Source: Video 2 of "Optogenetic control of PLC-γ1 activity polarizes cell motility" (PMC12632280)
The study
The authors build OptoPLC-γ1, a doxycycline-inducible PLC-γ1 fused to HaloTag and SspBμ. Blue light makes membrane-anchored iLID bind SspBμ, bringing the enzyme to the plasma membrane. They express wild-type or mutant versions in Plcg1-null mouse embryonic fibroblasts and follow the cell edge.

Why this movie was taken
One cell carrying the cancer-associated, activating mutant S345F is exposed to local 488-nm light twice, at different places; the second exposure starts about 20 min after the first ends. Left: confocal image of OptoPLC-γ1 S345F labelled with JF646 Halo ligand, shown inverted (darker = more signal). Right: map of the segmented cell against its mask just before photoactivation (black outline): red, protruded pixels; blue, retracted; tan, common to both. Dashed blue box: illuminated region, typically 27 × 27 µm. Images every 15 s; clock in mm:ss, 00:00 to 62:51. Scale bar 20 µm.

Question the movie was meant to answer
Does the cell's shape or edge movement change when the enzyme is recruited locally, and does the location of the light matter?

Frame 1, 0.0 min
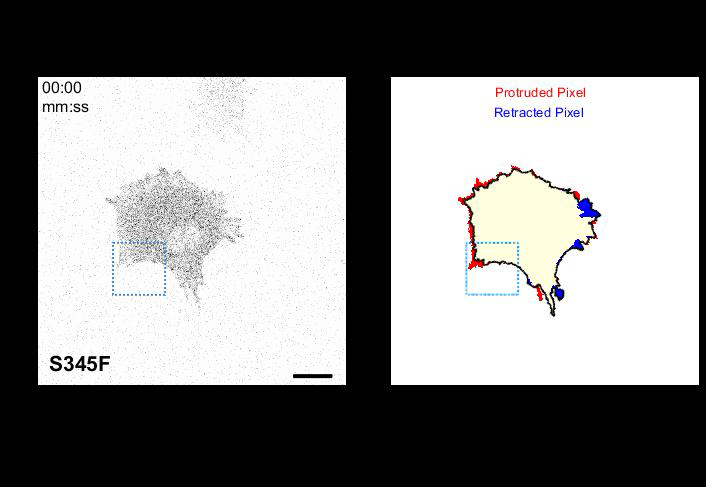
The cell is a Plcg1-null fibroblast whose PLC-γ1 activity should come from the introduced enzyme. In fibroblasts generally, growth-factor receptors recruit PLC-γ1 to the membrane, and phosphorylation of Tyr783 relieves its autoinhibition (PMC9203054). It then cleaves PIP2 into IP3, which releases calcium, and diacylglycerol, which activates PKC; losing PIP2 also affects actin-binding proteins. S345F is an activating mutation in the catalytic core, so bringing it to the membrane with light may be enough to start signalling, though some kinase input may still be needed. The experiment asks whether this local signal pushes the edge out, pulls it in or does neither.

OptoPLC-γ1 is still mainly cytosolic: JF646 label fills the cell diffusely, is sparser over a rounded area that is probably the nucleus, and shows no build-up in the box. The cell is spread, with a broad, finely spiked convex margin opposite a narrow, forked tail. The box covers a concave edge between the tail and a neighbouring corner, a shape typical of a contractile edge held between adhesions, so it probably isn't a spontaneous leading edge. Because the outline is the mask just before photoactivation, the map already shows the baseline drift: the cell still holds a rim about 3 µm wide along the boxed corner and flank that lies outside that outline, and has yet to fill a patch up to 7 µm deep at the side corner of the convex margin. Without light it is therefore drifting, if anything, away from the box.

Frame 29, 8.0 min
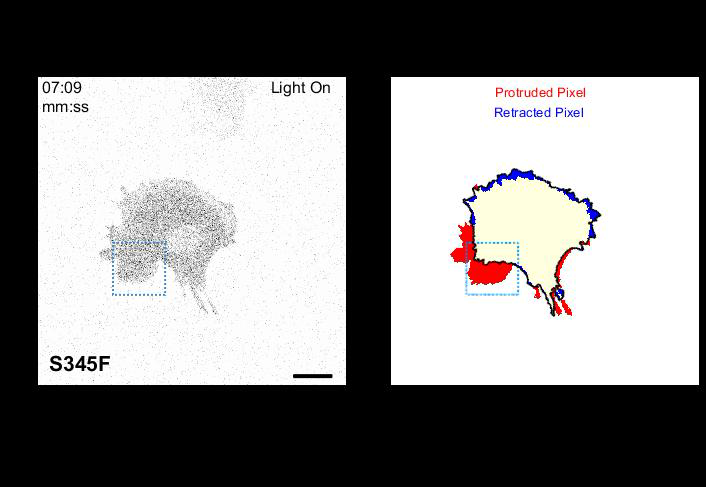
The fibroblast is building a new protrusion at the edge where OptoPLC-γ1 S345F is being recruited. The light comes on at about 02:39. JF646 over the boxed ground rises first, from about 0.9 times the mean of the rest of the cell to 1.1 by 03:54 and 1.2–1.3 by 05:00, while the edge has barely moved by 03:39. The corner then pushes out by 04:54, and by 07:09 a broad lobe reaches about 10 µm beyond the formerly concave edge. Recruitment thus leads protrusion by roughly a minute, the order expected if the enzyme triggers it.

The light reverses the cell's earlier drift: up to 02:15 the corner in the box receded by about 3 µm while the side corner of the opposite margin filled a patch several micrometres deep. Now the box advances and that margin withdraws up to 4 µm, perhaps the start of repolarization, while tail processes lengthen.

Diacylglycerol and PKC probably relax myosin II locally (regulation of myosin IIA by PLC and PKC is essential in fibroblast chemotaxis; PMC7164671) while branched actin pushes. The flank just outside the box extends almost as far as the lobe, which could reflect spread of diacylglycerol or of membrane-bound enzyme.

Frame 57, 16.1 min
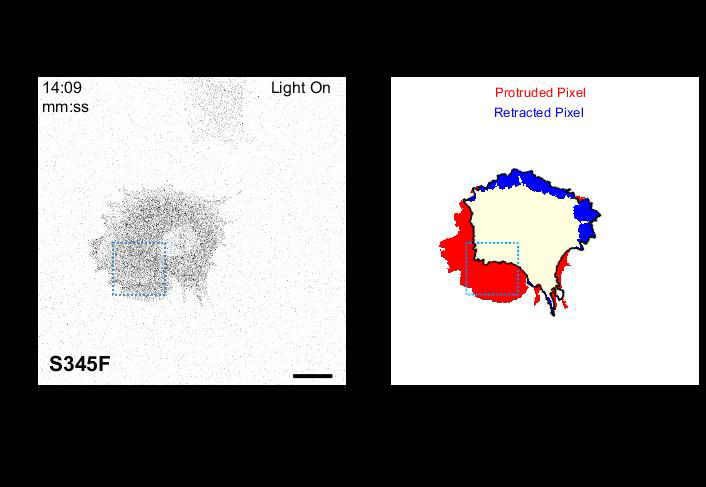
The fibroblast is repolarizing toward its light-recruited OptoPLC-γ1 S345F: the new protrusion becomes a broad lamella while the opposite margin withdraws further. The lobe grows quickly until about 09:24, stalls just inside the far limit of the illuminated region, then passes it by 14:09, about 20 µm beyond the old edge. During that stall the flank beside the box takes over, more than doubling its newly covered ground between 09:24 and 12:24. Protrusive activity was therefore not confined to where enzyme is being recruited, and the stall is better explained by slow adhesion building, or by local resistance, than by running out of lit membrane.

JF646 is now about 1.3 times denser in the box than in the rest of the cell, firmer evidence of recruitment, while the flank's label is sparser than the body's, at about 0.8 times. The flank nevertheless advances with a spiky edge, which favours spread of diacylglycerol or downstream actin signals over spread of the enzyme.

The convex margin retreats most at its side corner, by roughly 9 µm, beside a thin process that is probably a retraction fibre. Membrane tension or competition for actin regulators probably couples this retreat to the new front. The tail remains attached and its lengthening has not continued, so that was probably fluctuation.

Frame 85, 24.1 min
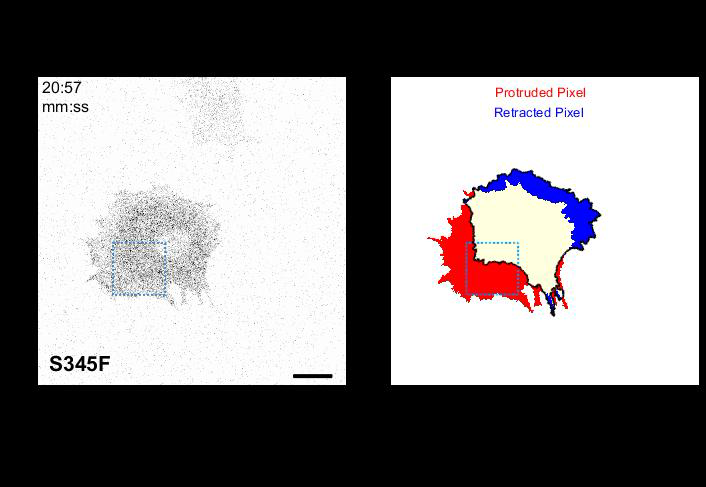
The fibroblast's leading edge now holds near the far limit of the light, but its front is still widening: the flank beside the box adds about half as much ground again between 14:09 and 20:09, while protrusion inside the box gains almost nothing. OptoPLC-γ1 S345F therefore seems to maintain the lit lamella while downstream signals keep pushing next to it. The smooth lobe becomes notched by 15:24; its outer rim creeps forward until about 17:39, falls back a few micrometres by 18:54, then partly recovers, carrying thin spikes that are either retraction fibres or filopodia. Because the sparsely labelled flank keeps advancing, a simple limit set by where enzyme is recruited fits poorly; PIP2 depletion under the light, membrane tension or PKC desensitization could each cause the local plateau.

The opposite margin keeps retreating, now up to 12 µm: separate withdrawn patches merge into one band, and the thin process at the side corner shortens. Retreat that continues after the leading edge has stalled suggests adhesion release and rear contractility, rather than only pull from the front.

Light ends at about 20:10. The newly covered ground peaks at that moment, and the outermost rim is already shrinking by 20:57. The lamella persists, and JF646 in the box has dropped only slightly, too early to judge enzyme release.

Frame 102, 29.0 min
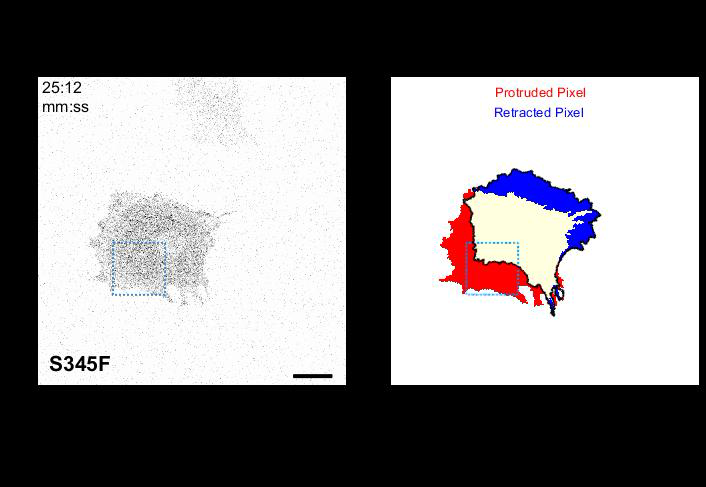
The fibroblast switches from gaining to losing ground at its front once the light is off, although most of the lamella stays. The spikes beyond the illuminated region shorten first, mostly by 21:42, and the flank then falls back a few micrometres; about a fifth of the ground newly covered at light-off is gone by 25:12. Upkeep at the outer rim therefore probably needed continuing recruitment.

OptoPLC-γ1 S345F is being released: JF646 in the box falls from about 1.3 times the rest of the cell at the end of the light to about 1.15 by 22 min, then levels off. In another cell of this study the Halo tag alone leaves its lit patch within about a minute. The remaining excess may be cell thickness or enzyme still held at the membrane. Because most of the lamella outlasts this loss, it probably rests on adhesions and actin already built.

The opposite margin retreats a few micrometres more, at much the same pace as before light-off, and the concave side edge begins to move inward, as expected if rear contractility outlives the signal. From 22:27 a thin process regrows at the side corner, into ground already vacated. It therefore isn't simply a retraction fibre left behind; it may be filopodium-like protrusion resuming as front dominance fades.

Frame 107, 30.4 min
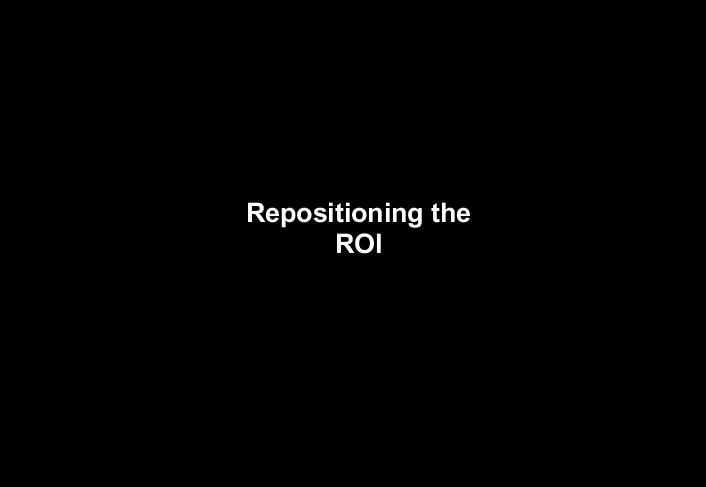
The fibroblast is out of view here: the movie breaks for a title card while the illuminated region is moved, so nothing can be said about its edge. When last seen, at 25:12, it still kept most of its first lamella while the opposite margin was withdrawn.

The first light ended around 20–21 min and the second is due about 20 min later, so much of the dark recovery may go unseen. In general that is long enough for iLID to release SspBμ, for diacylglycerol kinases to clear diacylglycerol and for PIP2 to be resynthesised, but adhesions and actin polarity may outlast them.

The new site tests whether OptoPLC-γ1 S345F sets the direction of protrusion. If it does, the newly lit edge should advance and the old lamella may give way; if it only amplifies existing polarity, the old front should be favoured. Retraction at the new site would instead suggest that the response depends on local contractility or adhesion.

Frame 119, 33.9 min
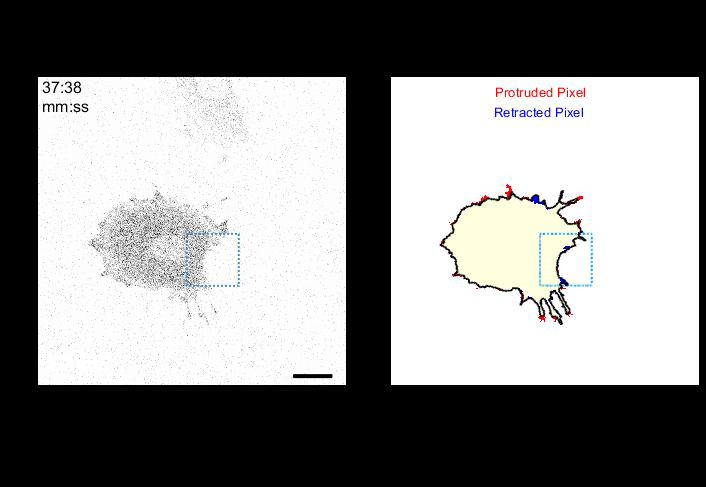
The fibroblast is back in view in its second pre-light baseline, and it has kept most of its first lamella through the unseen interval. The clock reads 37:38, about 12 minutes after the last view and probably a few minutes before the second exposure. If the field did not shift meanwhile, the cell still covers about 85% of the ground its first front held at 25:12; the missing part is mainly the flank and outer corner. The former rear has also re-advanced, recovering about a third of the ground it had vacated on the side now chosen for the light. Polarity thus seems to have relaxed by regrowth at the old rear more than by collapse of the old front.

OptoPLC-γ1 S345F looks mainly cytosolic: JF646 is diffuse, sparser over the probable nucleus, and no denser in the box than in the well-labelled cell body, as expected after full release from iLID.

The cell is now a compact oval. The new box covers a smooth, concave edge between a spiked corner and a cluster of thin, probably retraction, fibres. Such an edge is probably held under tension between adhesions, so it is again an unlikely place for spontaneous protrusion. Tiny differences in the box and at process tips are no larger than baseline fluctuation.

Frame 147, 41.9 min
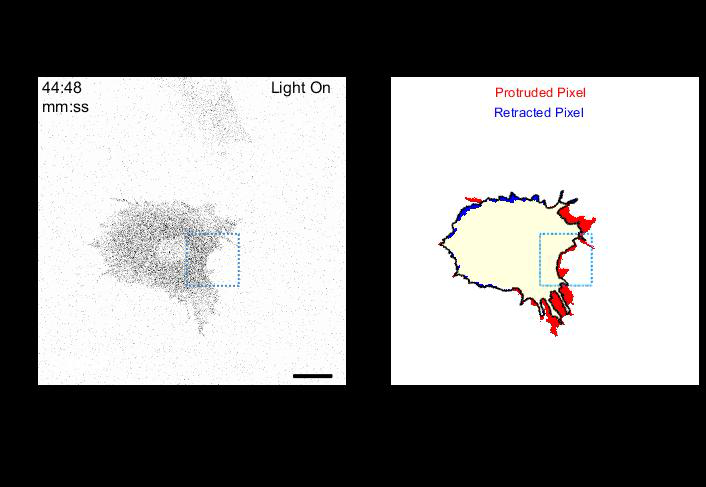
The fibroblast is starting a new front around its second recruitment site, evidence that the location of OptoPLC-γ1 S345F helps set where it protrudes. Light begins between 39:53 and 41:18, and by 42:33 JF646 is denser in the box than in most of the cell body, consistent with renewed recruitment.

The strongest growth flanks the box. By 42:33 lamella fills the gaps between the thin fibres; by 43:33 it is a rounded lobe, which then sharpens into a spike about 6 µm past the old fibre tips. The other corner follows, gaining several micrometres by 44:48. The concave edge between them creeps forward only a few micrometres, mainly near the fibres. Probably an actin arc under tension holds it back, while existing adhesions let protrusion advance at the corners; diacylglycerol or downstream signals could spread that far.

The opposite margin retreats slightly, mostly after 42:33, so front growth seems to precede rear withdrawal, as in the first exposure.

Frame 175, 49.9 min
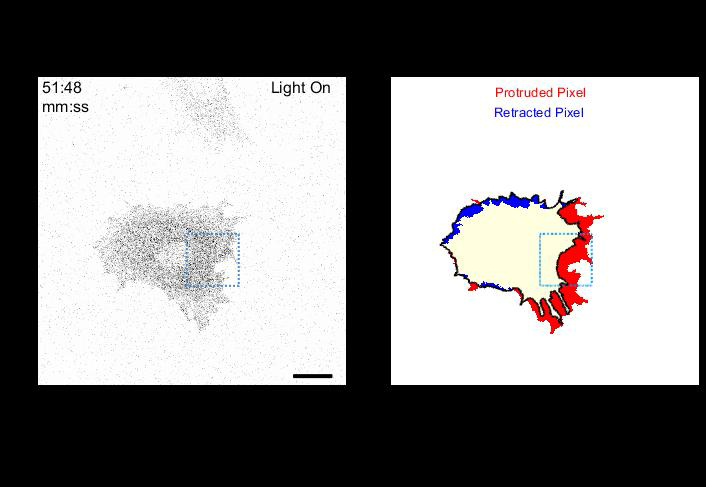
The fibroblast has now moved its strongest protrusion into the site where OptoPLC-γ1 S345F is recruited, as the resisting concave edge gives way. It yields piecemeal: the end near the fibres advances first and sends out spikes by 47:03, the part nearer the other corner fills from 48:18, and this part then overtakes to reach the far limit of the box by 51:48, roughly 10 µm gained. A notch left between them fits an edge under tension, advancing from new or existing adhesions, with PKC perhaps easing myosin tension. The flanks slow: the fibre-side lobe broadens without lengthening and the corner spike stops growing after about 47:03. Early growth beside the box was therefore probably a mechanical head start.

JF646 in the box stays about 1.45–1.5 times as dense as in the rest of the cell, against about 1.15 there before the light. That rise, rather than the sharp step at the box's inner boundary, is the better evidence of recruitment, because this boundary runs beside the sparsely labelled nucleus and part of the step was there already.

The side margin across the cell from the fibres and the shoulder away from the light retreat steadily, up to about 5 µm, while the pointed rear tip barely moves, so withdrawal is not simply opposite the new front.

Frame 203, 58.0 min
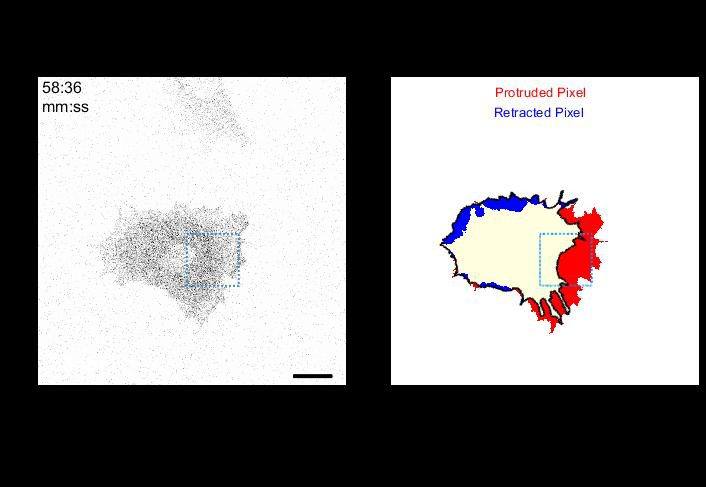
The fibroblast completes its new front: protrusion at the OptoPLC-γ1 S345F recruitment site becomes one continuous lamella whose leading part then plateaus. Between 51:48 and 54:03 most of the notch fills while the leading part pauses near the far limit of the light; by 55:18 this part has pushed several micrometres past it. The last gap, next to the fibre-side lobe, closes by 57:33. Lagging segments thus catch up, as expected if myosin tension in the old concave edge fades once adhesions form ahead of it. The deepest part of that edge has advanced about 20 µm. After 55:18 the leading part gains nothing more with light still on, recalling the first exposure's plateau, although filling behind it keeps the newly covered ground rising until the light ends.

The fibre-side lobe makes no net gain, while the spike at the other corner broadens into a small lobe. The rear shoulder keeps retreating toward the pointed tip, which probably stays anchored by adhesion.

Light ends at about 57:50. By 58:36 the rim beyond the illuminated region has already lost about a third of its ground, the same prompt turn from gain to loss as after the first light. JF646 in the box has begun to dip but remains dense, so it is too early to judge enzyme release.

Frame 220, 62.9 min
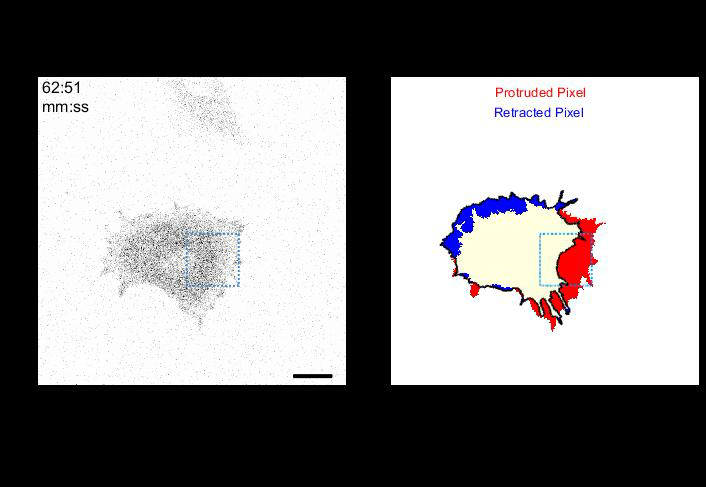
The fibroblast keeps its second lamella after the light ends but loses its outer rim, while the rear still withdraws. The parts beyond the illuminated region fall back a few micrometres, the corner lobe thins to a spike, and a small gap reopens beside the fibre-side lobe; about a fifth of the newly covered ground is gone 5 min after the light, as after the first exposure. Inside the illuminated region the lamella holds, probably on adhesions and actin already built.

OptoPLC-γ1 S345F is again leaving the lit membrane: JF646 in the box falls from about 1.45 to 1.2 times the rest of the cell, close to its level before the light, while the body's label rises slightly. Rim loss and enzyme release thus run together.

The pointed rear tip, steady until now, yields from about 60:06 and is blunted by 62:51, leaving ground up to about 7 µm deep, probably as its adhesion fails under contractility. Nearby, a thin process grows several micrometres beyond the old outline by 60:06, then thickens: new protrusion again resumes away from the lit site.

Two sites thus produced two local fronts in this cell, supporting location-dependent steering by OptoPLC-γ1 S345F. This movie has no control of its own, but in companion movies lit cells recruiting the Halo tag alone, or S345F with an apparently lipase-dead mutation, make no comparable front, so light or recruitment by itself is unlikely to explain it.

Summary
PLC-γ1 cleaves membrane PIP2 into IP3 and diacylglycerol, which can activate PKC. Here light brings OptoPLC-γ1 S345F to one patch of membrane in a fibroblast lacking its own PLC-γ1. At first the enzyme is diffuse and the chosen edge is concave and slightly receding, while the opposite side corner advances. Light begins at about 02:39; label rises in the box, a lobe pushes out by 04:54, extends about 20 µm by 14:09, then holds while its flank keeps spreading. The opposite margin withdraws. When light ends at about 20:10, the box loses part of its extra label within about 2 min and the front's rim falls back, but most of the lamella stays.

The cell is out of view from 25:12 to 37:38, yet still covers about 85% of its first lamella's ground on return. A second exposure, on a side facing away from the first front, begins at about 40:18. Corners beside the lit site advance first; the concave edge follows, forming one lamella by 57:33. Light ends at about 57:50; label again falls, the rim recedes, the lamella persists to 62:51 and the rear retreats. Probably PKC eases local myosin tension while actin pushes, but neither pathway was imaged.

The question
Yes for this cell: recruitment is followed by protrusion at the lit edge and withdrawal elsewhere, and moving the light adds a front at the new site. The frames at 20:57 and 62:51 show lamellae over the first and second sites; 00:00 and 37:38 show that neither edge was advancing strongly beforehand. JF646 in the box rises from 0.9 to about 1.3 times the rest of the cell in the first light and from 1.15 to 1.5 in the second, and falls after each.

The movie answers the shape question clearly and the location question largely, since protrusion also spreads beside the light and early second growth was strongest there. The cause is not tested here, but companion movies help: lit cells recruiting the Halo tag alone protrude by at most about 4% of their area, wild-type enzyme by about 4–6%, and S345F with a mutation labelled H33FA, probably the lipase-dead H335A (PMC9203054), by about 3%, against 17–60% in other S345F cells and 38% and 24% here. Adding Y783F largely blunts S345F despite clear recruitment. These point to lipase activity, but are one or a few cells each.

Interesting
1. Both leading edges stop advancing about 12–15 min into continuous light, yet newly covered ground peaks just as the light ends and then drops by about a fifth in 5 min, both times. The rim seems to need continuing recruitment; PIP2 depletion or membrane tension may limit the leading edge. The turn at light-off is clear, the plateau's cause uncertain. Image diacylglycerol and PIP2 sensors while enlarging or advancing the box.

2. At the second site, corners advance before the concave edge between them (42:33–48:18), which then yields piecemeal. A contractile actin arc may have to relax before protrusion. The order is clear, the mechanism moderately likely. In companion movies the PKC inhibitor Gö6976 and the calcium chelator BAPTA-AM reduce protrusion and nearly abolish rear withdrawal, in one cell each. Image myosin II and paxillin, and test whether PKC inhibition prolongs the delay or myosin inhibition removes it.

3. The lamella outlasts the enzyme: label leaves within minutes, but about 58% of the ground covered at 20:09 is still occupied at 62:51, and the old rear regrew in the dark. A new front may therefore be added without erasing the old one; the later rear retreat trims mainly the first front's outer flank. This is tentative because the transition was unseen. Film the dark interval continuously, with and without a second exposure, with adhesion markers.

